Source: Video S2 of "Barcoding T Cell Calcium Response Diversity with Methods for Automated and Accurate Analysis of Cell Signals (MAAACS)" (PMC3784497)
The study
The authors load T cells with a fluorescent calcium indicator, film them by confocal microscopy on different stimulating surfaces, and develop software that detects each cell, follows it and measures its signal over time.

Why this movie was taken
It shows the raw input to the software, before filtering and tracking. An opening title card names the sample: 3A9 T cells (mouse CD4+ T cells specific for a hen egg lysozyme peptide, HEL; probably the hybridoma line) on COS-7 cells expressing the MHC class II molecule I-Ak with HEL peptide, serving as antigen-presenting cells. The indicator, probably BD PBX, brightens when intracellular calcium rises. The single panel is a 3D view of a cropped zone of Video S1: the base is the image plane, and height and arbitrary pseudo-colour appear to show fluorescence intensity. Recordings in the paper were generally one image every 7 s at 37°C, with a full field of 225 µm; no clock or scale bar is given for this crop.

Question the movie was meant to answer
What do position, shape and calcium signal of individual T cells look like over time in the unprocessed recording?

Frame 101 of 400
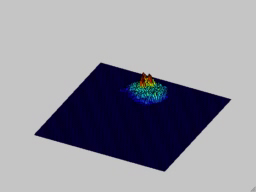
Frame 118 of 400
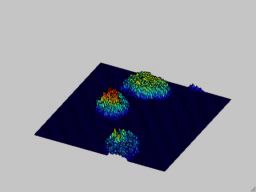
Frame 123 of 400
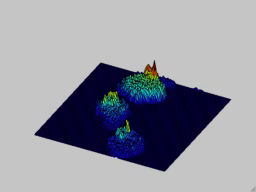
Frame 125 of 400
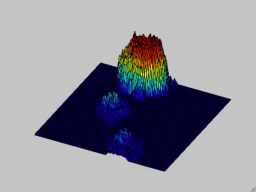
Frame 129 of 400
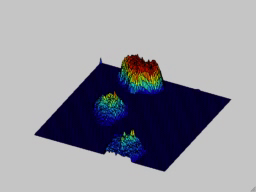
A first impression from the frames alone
Two alternating states: spiky polarised cells that do not surge, and smooth domes that do. Seen: the first cell carries an off-centre twin peak at 101-123, surges at 125, and when a cell reappears at its site it is a smooth round dome for nearly all the rest of the movie. The third cell has spikes until 134, surges just outside the crop near 160, and returns as a smooth mound (194-217). The corner cell has spikes at 237-251, loses them by 260-263, surges at 279-280, is a smooth faint mound at 286-297, and regains a peak by 308. The second and settled cells keep peaks and never clearly surge. Known: calcium rises tend to stop and round T cells. Inference: the local peak may be a polarity structure (dye-rich organelles in a uropod) that disperses around strong signalling and re-forms afterwards, so the raw signal may report both cell state and calcium. The rule is not strict: the third cell shows spikes between later surges (251, 274).

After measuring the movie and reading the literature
Bright spots in T cells usually outlast calcium surges
Three hand-picked T cells seemed to lose a bright internal spot around calcium surges, but across the full recording spotty and smooth cells surge about equally often, and in 37 of 40 surges that began in spotty cells the brightest point was on the same side of the cell afterwards.

The first reader proposed that T cells alternate between a spiky polarised state that does not surge and a smooth round state that does. The identity of the spots cannot be tested here: there is no organelle marker, z-stack or ratiometric dye. What can be tested is the timing, in the full-field version of the same recording (Video S1).

The individual descriptions are mostly accurate. The first cell has an off-centre peak, surges at 124-130, and the round cell left at its site is smooth for nearly all the rest of the movie. The corner cell surges at 279-283, is faint and smooth until about 294, then regains a peak. But in the corner and third cells the peak first disappears about two minutes before the surge, and the second cell loses and regains its peak with no surge at all.

As a general rule the proposal fails. Of 125 detected surges, 85 (47 cells) could be compared just before and just after: the mean peak-to-body change was -0.014 (95% CI -0.063 to 0.034) and roundness did not change. Spotty cells became smooth after 4 of 29 surges and in 10 of 79 surge-free intervals, and spotty cells were about as likely to surge next as smooth ones.

One result goes the other way. Ten to thirty frames after surges the ratio is lower. Against matched surge-free controls this is not distinguishable from zero in all cells, but in cells touching no neighbour it just is (-0.085, CI -0.171 to -0.003; 5/16 spots lost versus 23/162). The contrast change does not exclude zero. A weak, late smoothing in a minority is therefore not excluded.

The spots are real image features, visible in 2D and after median filtering. In 37 of 40 measurable surges (26 cells) the brightest point afterwards lay within 60 degrees of its earlier direction, against 35% when directions were shuffled between cells. These events were selected for having a spot beforehand. Spot contrast hardly grows as the body brightens: 25 of 28 spotty cells lie below half the proportional slope, although slopes vary and 3 do not. A nearly constant bump on a rising background looks flatter; clipping and apparent colour rescaling add to this.

By inference, the likeliest account is a lasting dye-rich or thicker region, with focus contributing. The authors already mention rare hotspots, report no significant sequestration, and mention rounding with calcium rise. The nearest other papers describe ratiometric polar calcium signals. What is left is technical: raw resting brightness may include a non-cytosolic part. All numbers come from one compressed pseudo-colour recording.

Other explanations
1. Two alternating states, polarity structure dispersing around surges and re-forming (the reader). For: first and corner cells; late ratio fall, above control in non-touching cells. Against: no immediate change (85 events), no prediction of surges, loss before surge in two named cells, loss without surge in the second cell, direction kept in 37/40. As a general rule about 5%; as a weak late effect or in a minority of cells about 30%.
2. Focus or height. For: ratio tracks edge sharpness (rho +0.47; partly circular, since a spot near the edge sharpens it); third cell's section 53-58 px when smooth versus 116-126 before. Against: the dome grew to 86-102 px and stayed smooth at 1.05. Needs a z-stack; untested. As sole cause about 20%, as contributor about 60%.
3. Local calcium rise in a uropod or at the contact. For: known polar calcium signals. Against: contrast nearly flat with body signal in 25/28 cells and spots lasting minutes. Needs a ratiometric dye; untested. About 15%.
4. Noise or rendering. Against: spots in 2D S1 and in filtered S4. Under 3%.
5. Rounding with surging. Supported across cells (axis ratio 0.87 in 49 surging vs 0.74 in 62 non-surging, p<0.001), and slightly after surges (p=0.006), but not tied to spot loss within cells (rho -0.06, p=0.23).

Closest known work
PMC3784497 (source, opened): nearest. Hotspots, mitotracker control, rounding with calcium rise. Left over here: surge-aligned test of the spot, its kept direction, and its near-constant contrast.
PMC5747518 (passages opened): ratiometric Salsa6f T cells; local calcium signals at the back of moving cells precede pauses; cites older work that calcium causes arrest and loss of polarity. Same: calcium, shape, polar signal. Differs: local transients, not a lasting spot.
PMC3428288 (passages opened): fura-2 oscillations in the uropod in 9/19 migrating human T cells. Same: polar signal. Differs: ratiometric and oscillating.
Searches 24-27, 31 and 32 gave nothing closer among the hits returned.

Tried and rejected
S2 contains many exact duplicate frames and S1 none after the title card, so timing comes from S1. A script failed after printing first-surge-only results (47 cells, ratio p=0.78) and was rerun in full. Pixel variation and spot offset gave the same immediate null (p=0.49, 0.55). Tests added on review: direction shuffled between cells, non-touching cells, duration classes, clipping-safe slope and matched surge-free controls for the late window; the last partly went against my reading in non-touching cells. Positive control: the measure separates the spotty second cell (1.24-2.11) from the smooth dome (mostly 1.05-1.18) and sees a spot leave and return. Limits: fragmented tracks (the corner cell's surge is missing from the automatic list), many tests without multiplicity correction, one recording.

